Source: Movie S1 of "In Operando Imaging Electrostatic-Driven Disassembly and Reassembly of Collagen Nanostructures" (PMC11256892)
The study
The authors image purified bovine type I collagen adsorbed on a mica surface in buffer, exchange the buffer with a peristaltic pump to change the pH during imaging, and compare what they see with molecular dynamics simulations.

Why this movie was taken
It is the main real-time recording of collagen through a pH cycle, from 7.4 to 2.2 and back to 7.4. There are no cells and no fluorescent markers. It is a single panel of AFM topography (tapping mode, peak force 390 pN, 27 °C); colour shows height, presumably brighter for higher, but no colour scale is visible in the supplied frames. According to the paper, the starting field holds collagen molecules, a few scattered nanofibrils and a nanoribbon (nanofibrils side by side). Imaging rate 1 frame per second; the printed clock runs from 0 to 35 s and the pH is printed at top right. Many file frames are repeats. Scale bar 250 nm.

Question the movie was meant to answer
Does the arrangement of collagen on mica change when the pH of the buffer is changed, how, and how fast?

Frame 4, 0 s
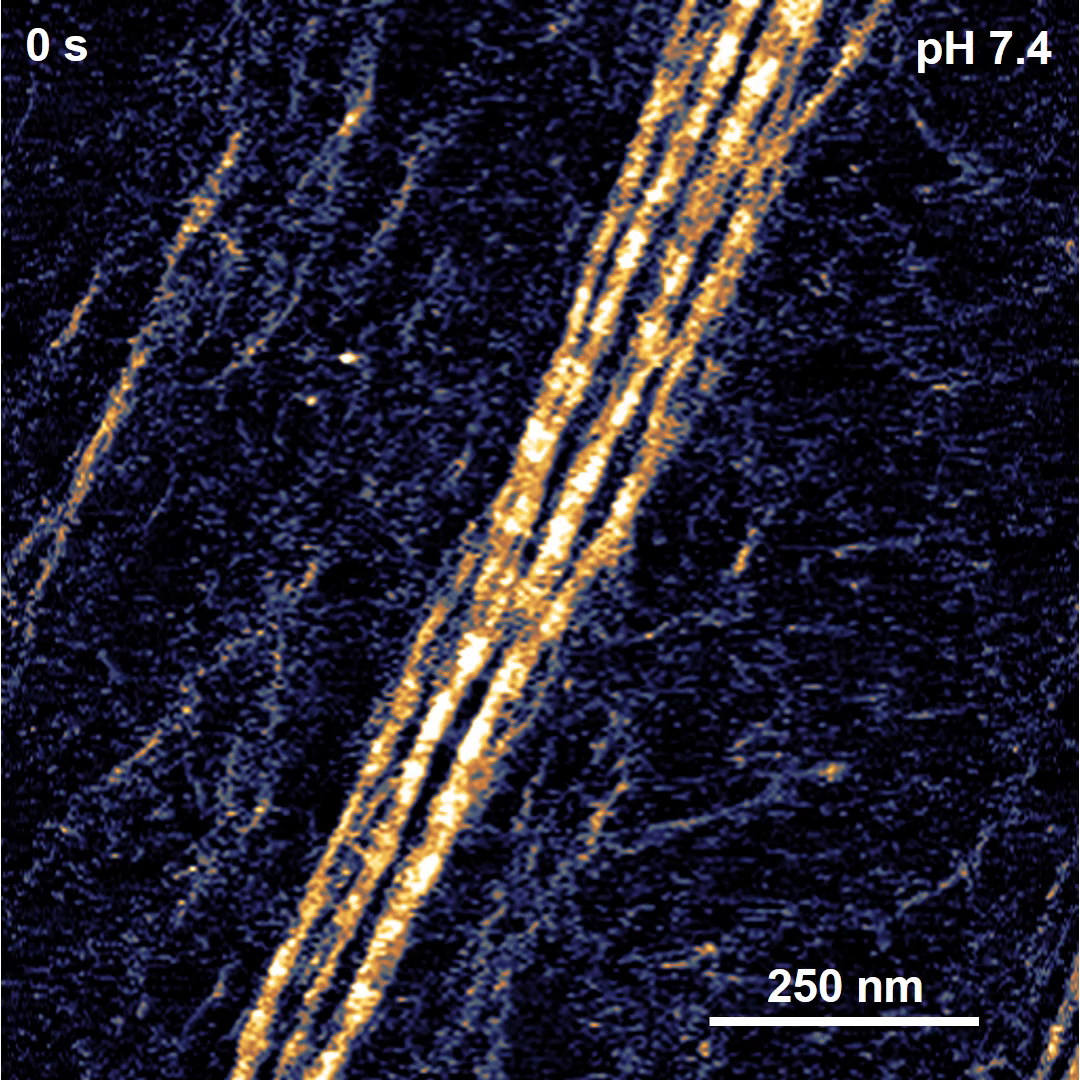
Type I collagen is a stiff triple helix about 300 nm long and 1.5 nm thick. Its lysines and arginines carry positive charge, and at neutral pH its aspartates and glutamates carry negative charge. Known work shows that near neutral pH these opposite charges, with hydrophobic contacts, hold staggered helices side by side, giving native fibrils their 67 nm D-period (PMC9642350). Here the collagen lies on mica, whose negative surface also attracts and can align it. Dropping to pH 2.2 should protonate most carboxylates, leaving the helices strongly positive: they should repel one another yet still be drawn to mica. The experiment asks which attraction wins, how fast, and whether the change reverses.

At pH 7.4 the collagen is in its assembled state. Nanofibrils, four in the upper half and three in the lower, run nearly parallel as a ribbon about 105-130 nm wide, separated by narrow gaps and joined where strands merge or cross between neighbours. Taller segments recur along them at a mean spacing of 67 nm, so the helices are very probably packed in D-stagger, although single helices are not resolved. A thinner, forked nanofibril lies beside the ribbon at a similar angle. Between them, faint, broken strands are probably single molecules or small groups, some perhaps loosely held and blurred by their own motion. One frame cannot show whether this arrangement is stable.

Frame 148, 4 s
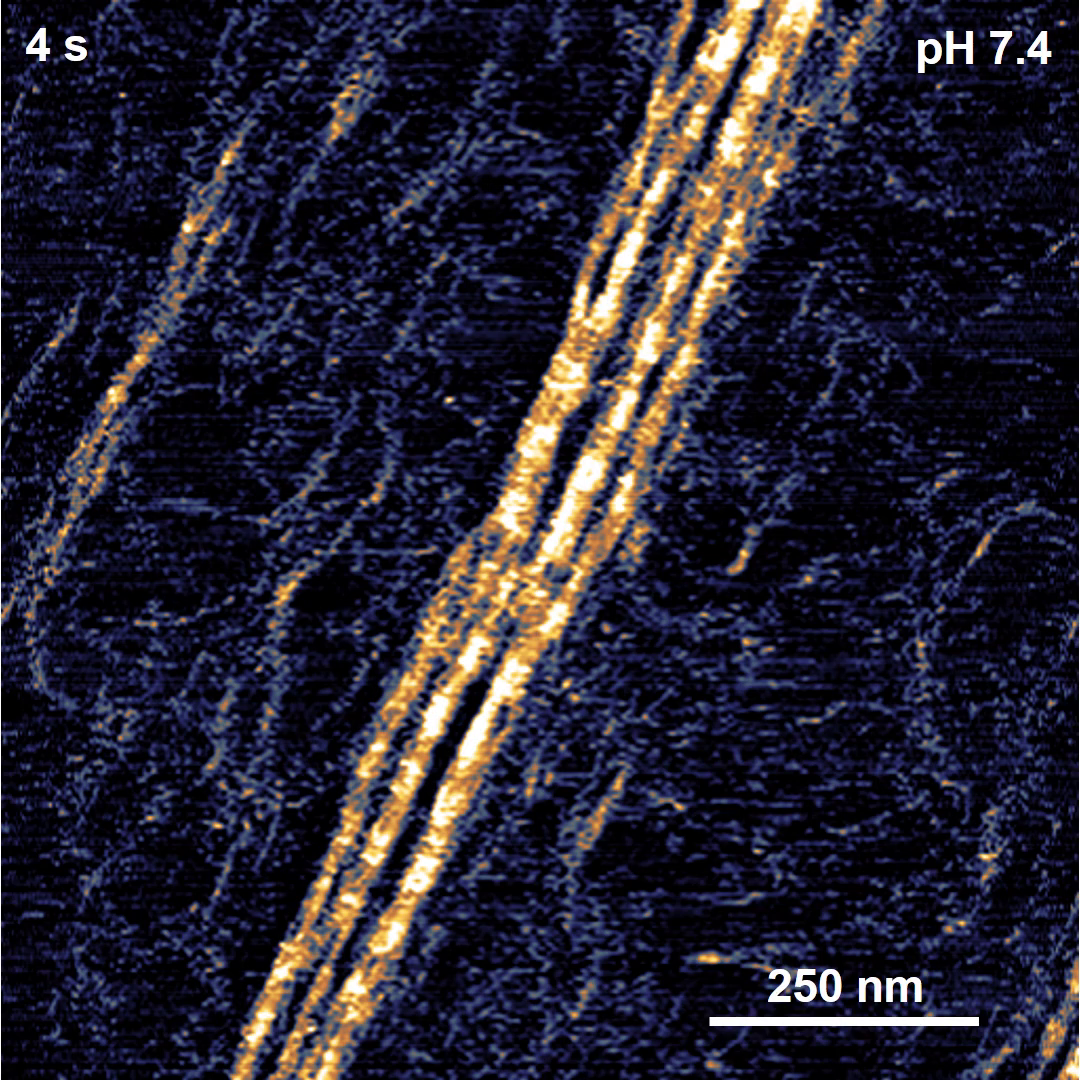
At pH 7.4 the ribbon holds together, which answers the stability question left open at 0 s, at least for four seconds. Its nanofibrils keep their course, gaps and central junction, and most of their tall segments stay in place, still repeating every 67 nm in each scan. Those segments are therefore built into the packing rather than noise, which supports D-stagger. Many weak contacts along neighbouring helices probably share the load, so losing a few frees nothing.

Collagen with fewer partners is less settled. Faint strands around the ribbon change shape or position within a second or so, and a curved one becomes clear on the far side of the ribbon by 4 s. The thin nanofibril stays attached, but its strands separate and rejoin locally, and the side branch at the ribbon's upper edge becomes fainter and more broken. These strands are probably held weakly by mica and moved by thermal motion, though the scanning tip may also nudge them. This is the baseline against which any acid effect must stand out.

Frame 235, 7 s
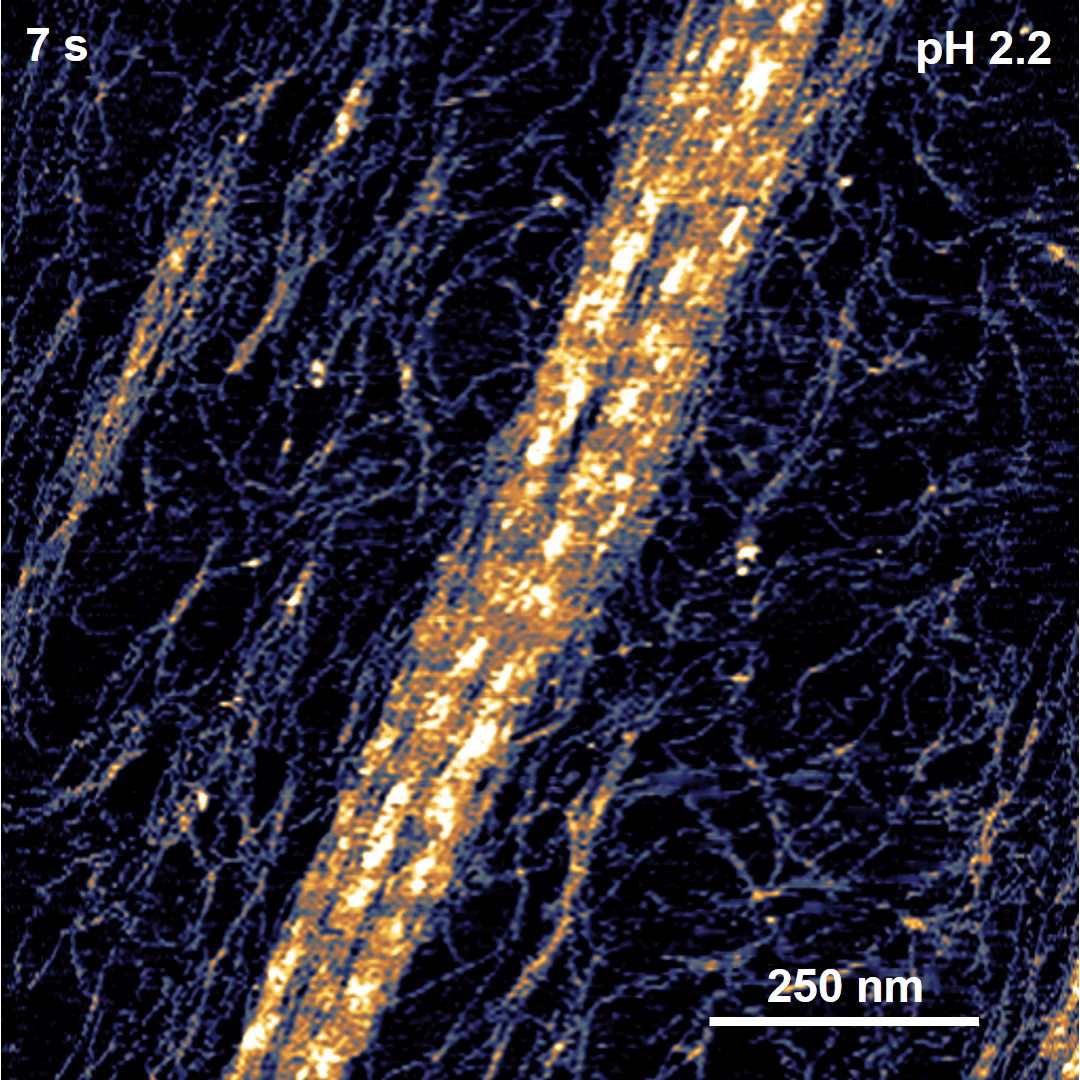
Acid is loosening the side-to-side bonds between helices. At 5 s the nanofibrils keep their gaps. At 6 s, the first frame at pH 2.2, the upper ribbon begins to spread while the lower half still looks neutral, perhaps because acid arrived partway through that scan. By 7 s the whole ribbon is roughly a quarter to a third wider, its gaps have largely filled, its tall segments are broken into short patches, and thin strands fringe its edges. The thin nanofibril also splays into finer strands.

Protonation itself is far faster than this, so buffer exchange and helix sliding probably set the pace. Lost carboxylate charge would remove the salt bridges, leaving positive helices to repel one another but stay on mica. On the surrounding mica, many strands are now sharp and continuous, well beyond the baseline flicker. They are probably pinned more firmly or newly adsorbed, though altered tip–sample forces could also sharpen them. The ribbon keeps its course, so disassembly is incomplete.

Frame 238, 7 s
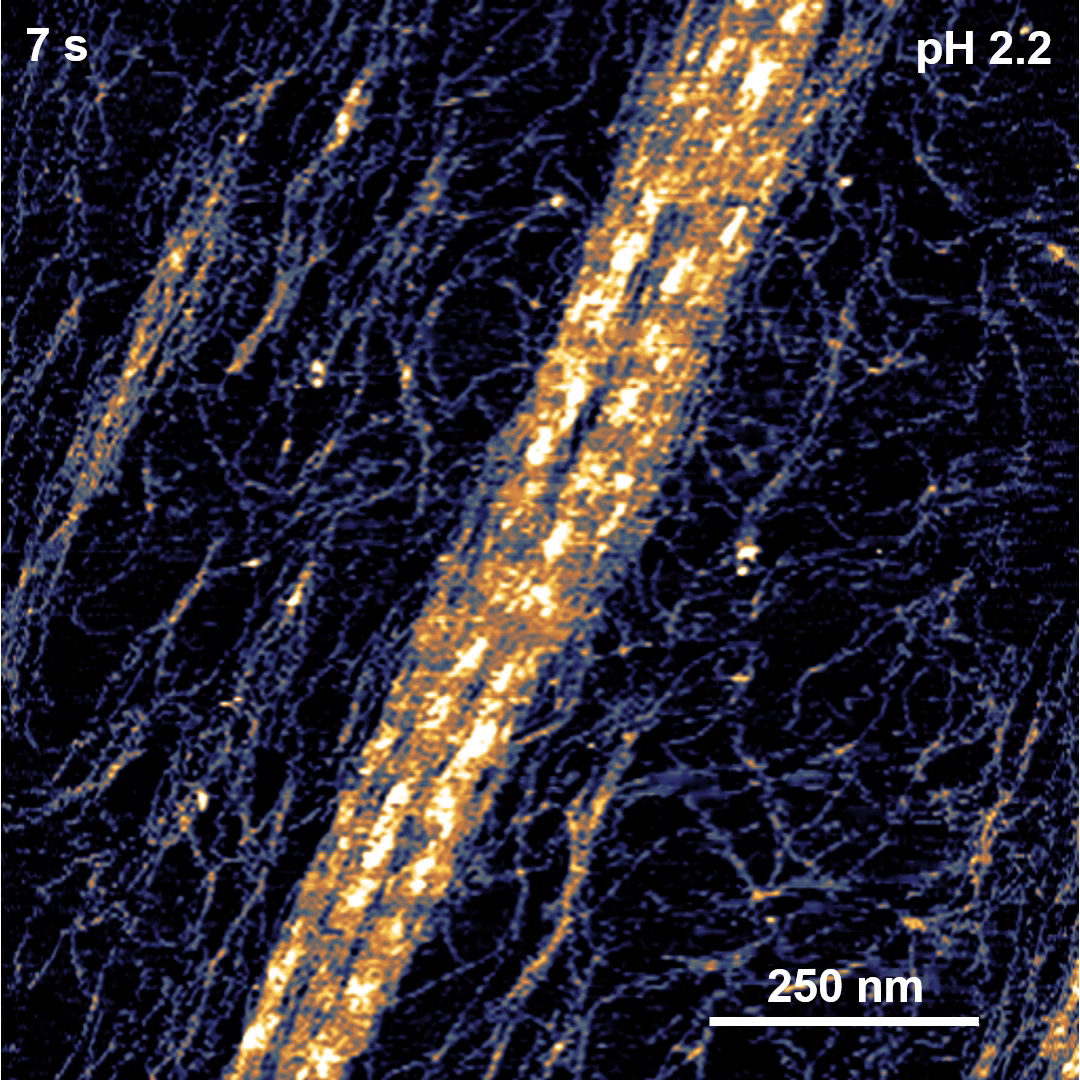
The collagen shows no new change here, because the clock still reads 7 s and this is the same scan repeated. Every strand matches exactly, so the match cannot mean that the acid-loosened ribbon has paused or reached a stable state.

The scan does qualify the earlier point about firmer pinning. Most strands on the mica beside the ribbon are sharp, but a few blur into short streaks along the scan lines, notably next to the small forked bundle on the ribbon's far side. Those segments probably moved while the tip was crossing them, so some collagen still seems to be held loosely at pH 2.2. The next new scan must show whether the ribbon keeps spreading.

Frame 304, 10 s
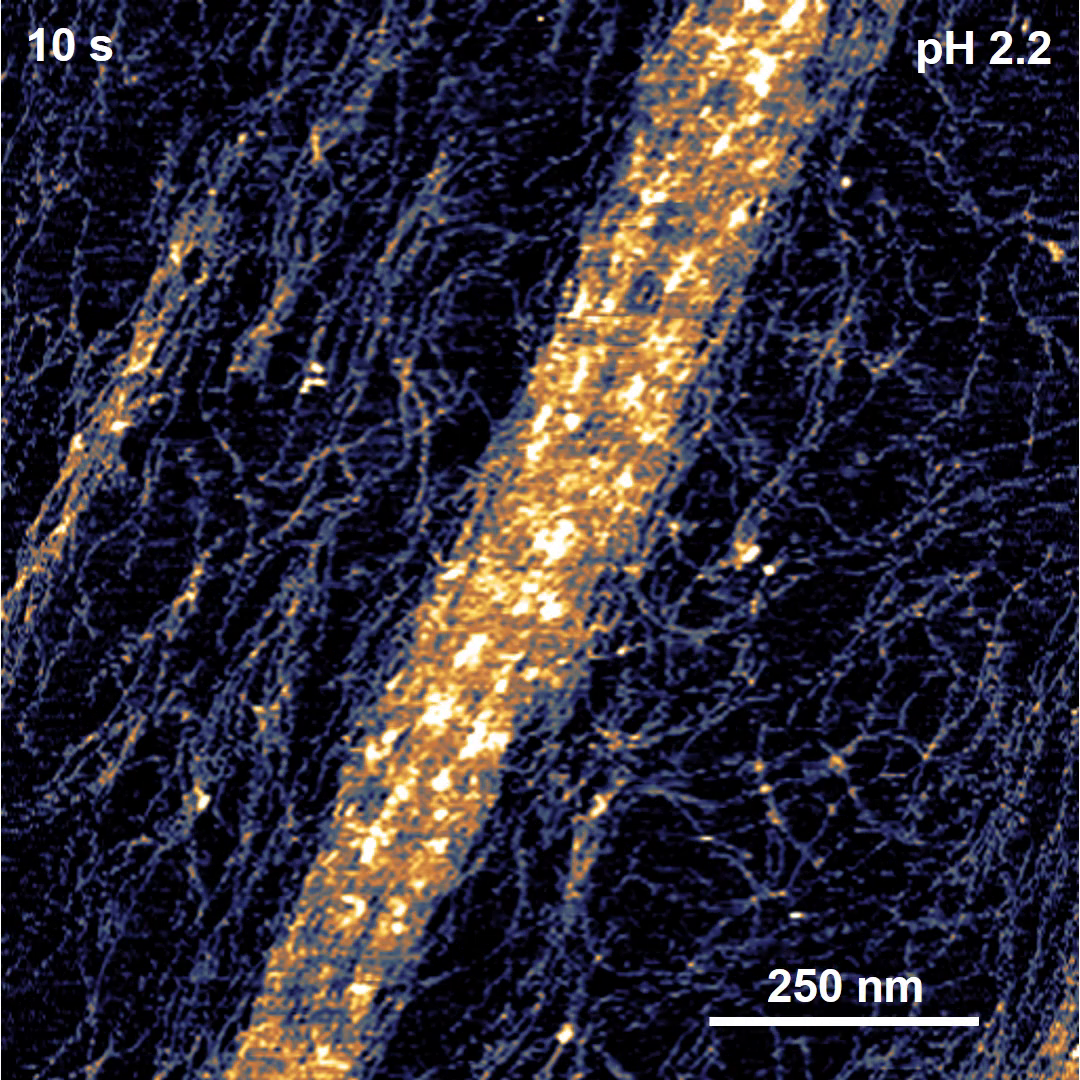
Acid is erasing the boundaries between the ribbon's nanofibrils faster than it is scattering their helices. Through 8 and 9 s the long gaps close piecemeal, some briefly reopening, and by 10 s few continuous ones remain. The tall segments shrink into small scattered patches, and lower patches appear near both ends, while overall the ribbon widens only slightly. Yet the patches still repeat about every 67 nm, in step with the tall segments before acid. Helices freed from their neighbours are therefore probably shifting sideways into the gaps and settling toward the mica, while enough of them keep their lengthwise register to preserve the D-repeat. Tip pressure on softened collagen could add to the flattening, and the molecules themselves are not resolved well enough to follow.

Smaller assemblies are coming apart further. The forked bundle beside the ribbon loses much of its lower part, and short bundles on the opposite side lose their tall segments, perhaps because fewer neighbours hold each helix. Strands on the mica still shift, yet several keep their course. Attraction to mica, and crowding by other strands, probably limits how far repelled helices can move, so the ribbon loosens without dissolving.

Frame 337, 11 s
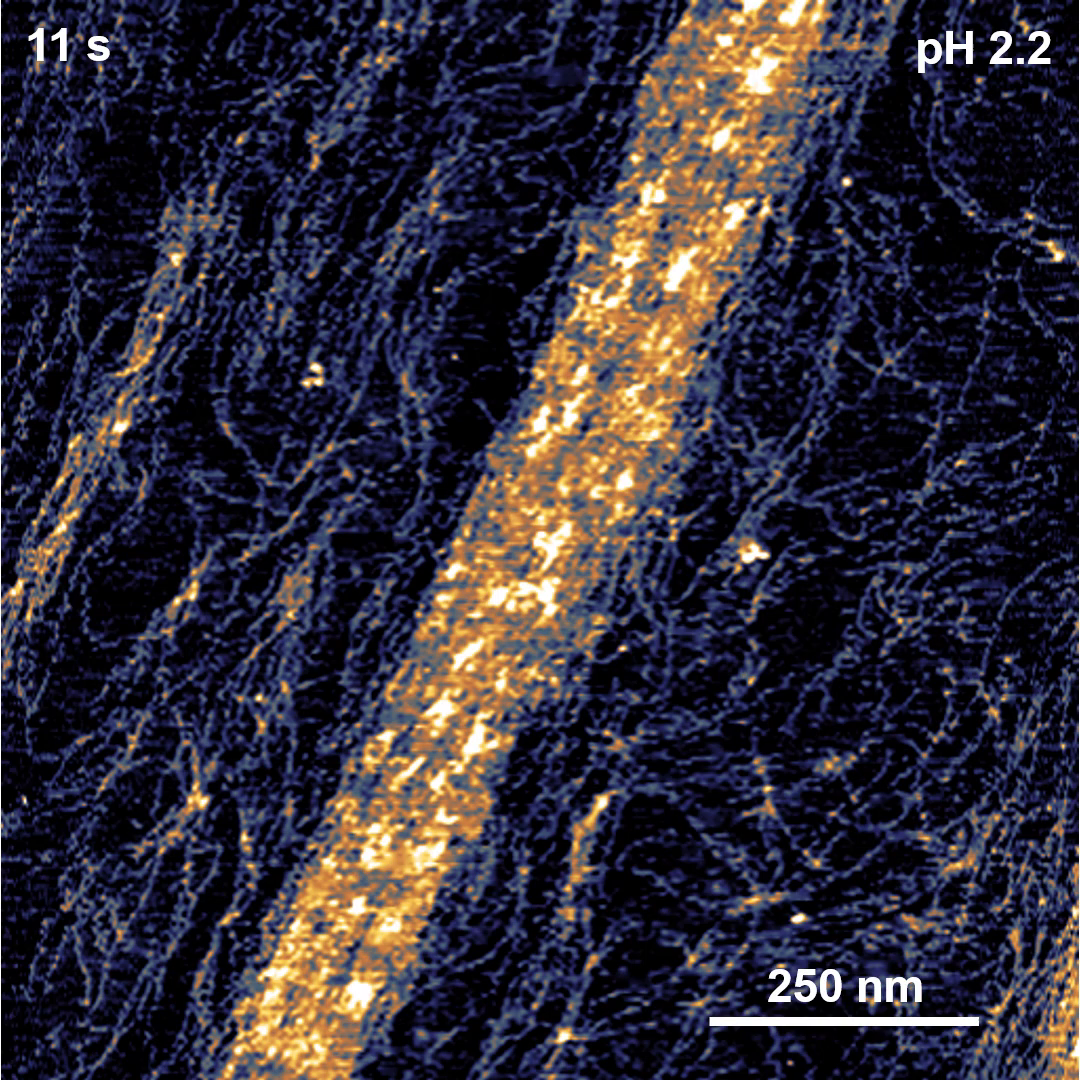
Acid is still reworking the collagen, but the ribbon's spread is slowing: its course and overall width barely change over this second. What changes is height within it. More of both margins now lies low, leaving a ragged fringe beside a taller core, as expected if outer helices, with fewest neighbours, loosen first and settle toward the mica. The low patch near the ribbon's lower end has mostly filled in again, so the low end patches I noted at 10 s were not lasting thinning; mobile helices or a change in tip tracking could explain that. Several tall patches keep their places, so some stacked collagen persists.

The thin nanofibril opens further into fine, lower strands, and short bundles near it fade. Around the ribbon, several continuous strands and meeting points seen at 10 s are broken or rearranged, so collagen on the mica remains mobile. Thermal motion probably drives this, perhaps helped by the tip.

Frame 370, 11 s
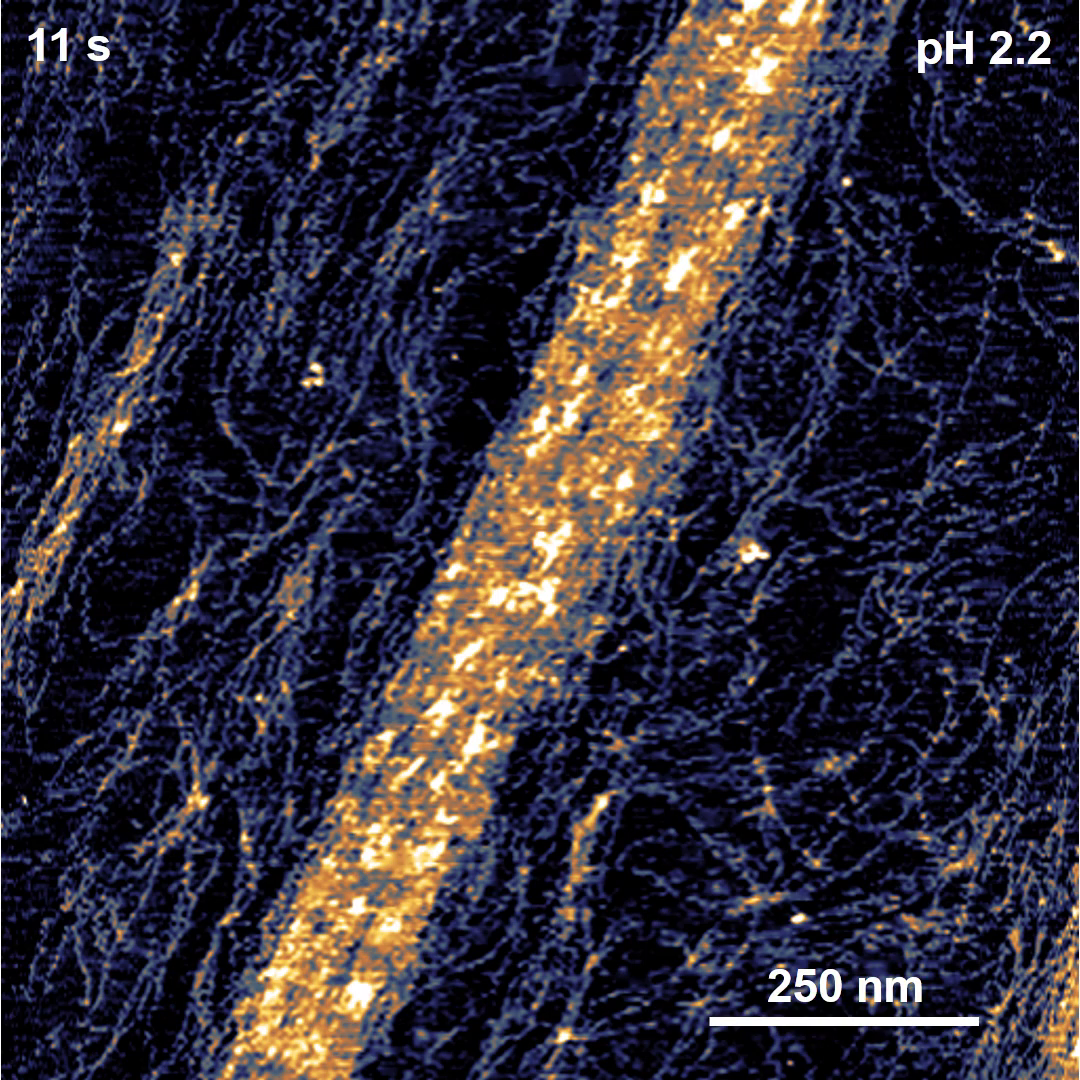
The collagen's state has not advanced here: this is the same 11 s scan repeated, matching strand for strand, so it says nothing about whether the acid-loosened ribbon has stopped spreading.

The scan does show how differently collagen behaves with and without neighbours at pH 2.2. Helices in the ribbon still share one long axis. Its tall segments look like scattered patches, but over the whole ribbon they still repeat every 67 nm, and in step with their positions before acid. Acid has therefore disrupted the side-to-side packing far more than either the overall alignment or the lengthwise stagger, probably because helices pressed against mica and one another can shift sideways a little more easily than they can turn or slide their whole length. On the far side of the ribbon from the thin nanofibril, many thin strands curve, cross and meet in an open mesh. In other AFM work, adsorbed collagen is more curved at lower pH and lower salt (PMC13463538), which may contribute, but one scan cannot separate bending from overlapping molecules.

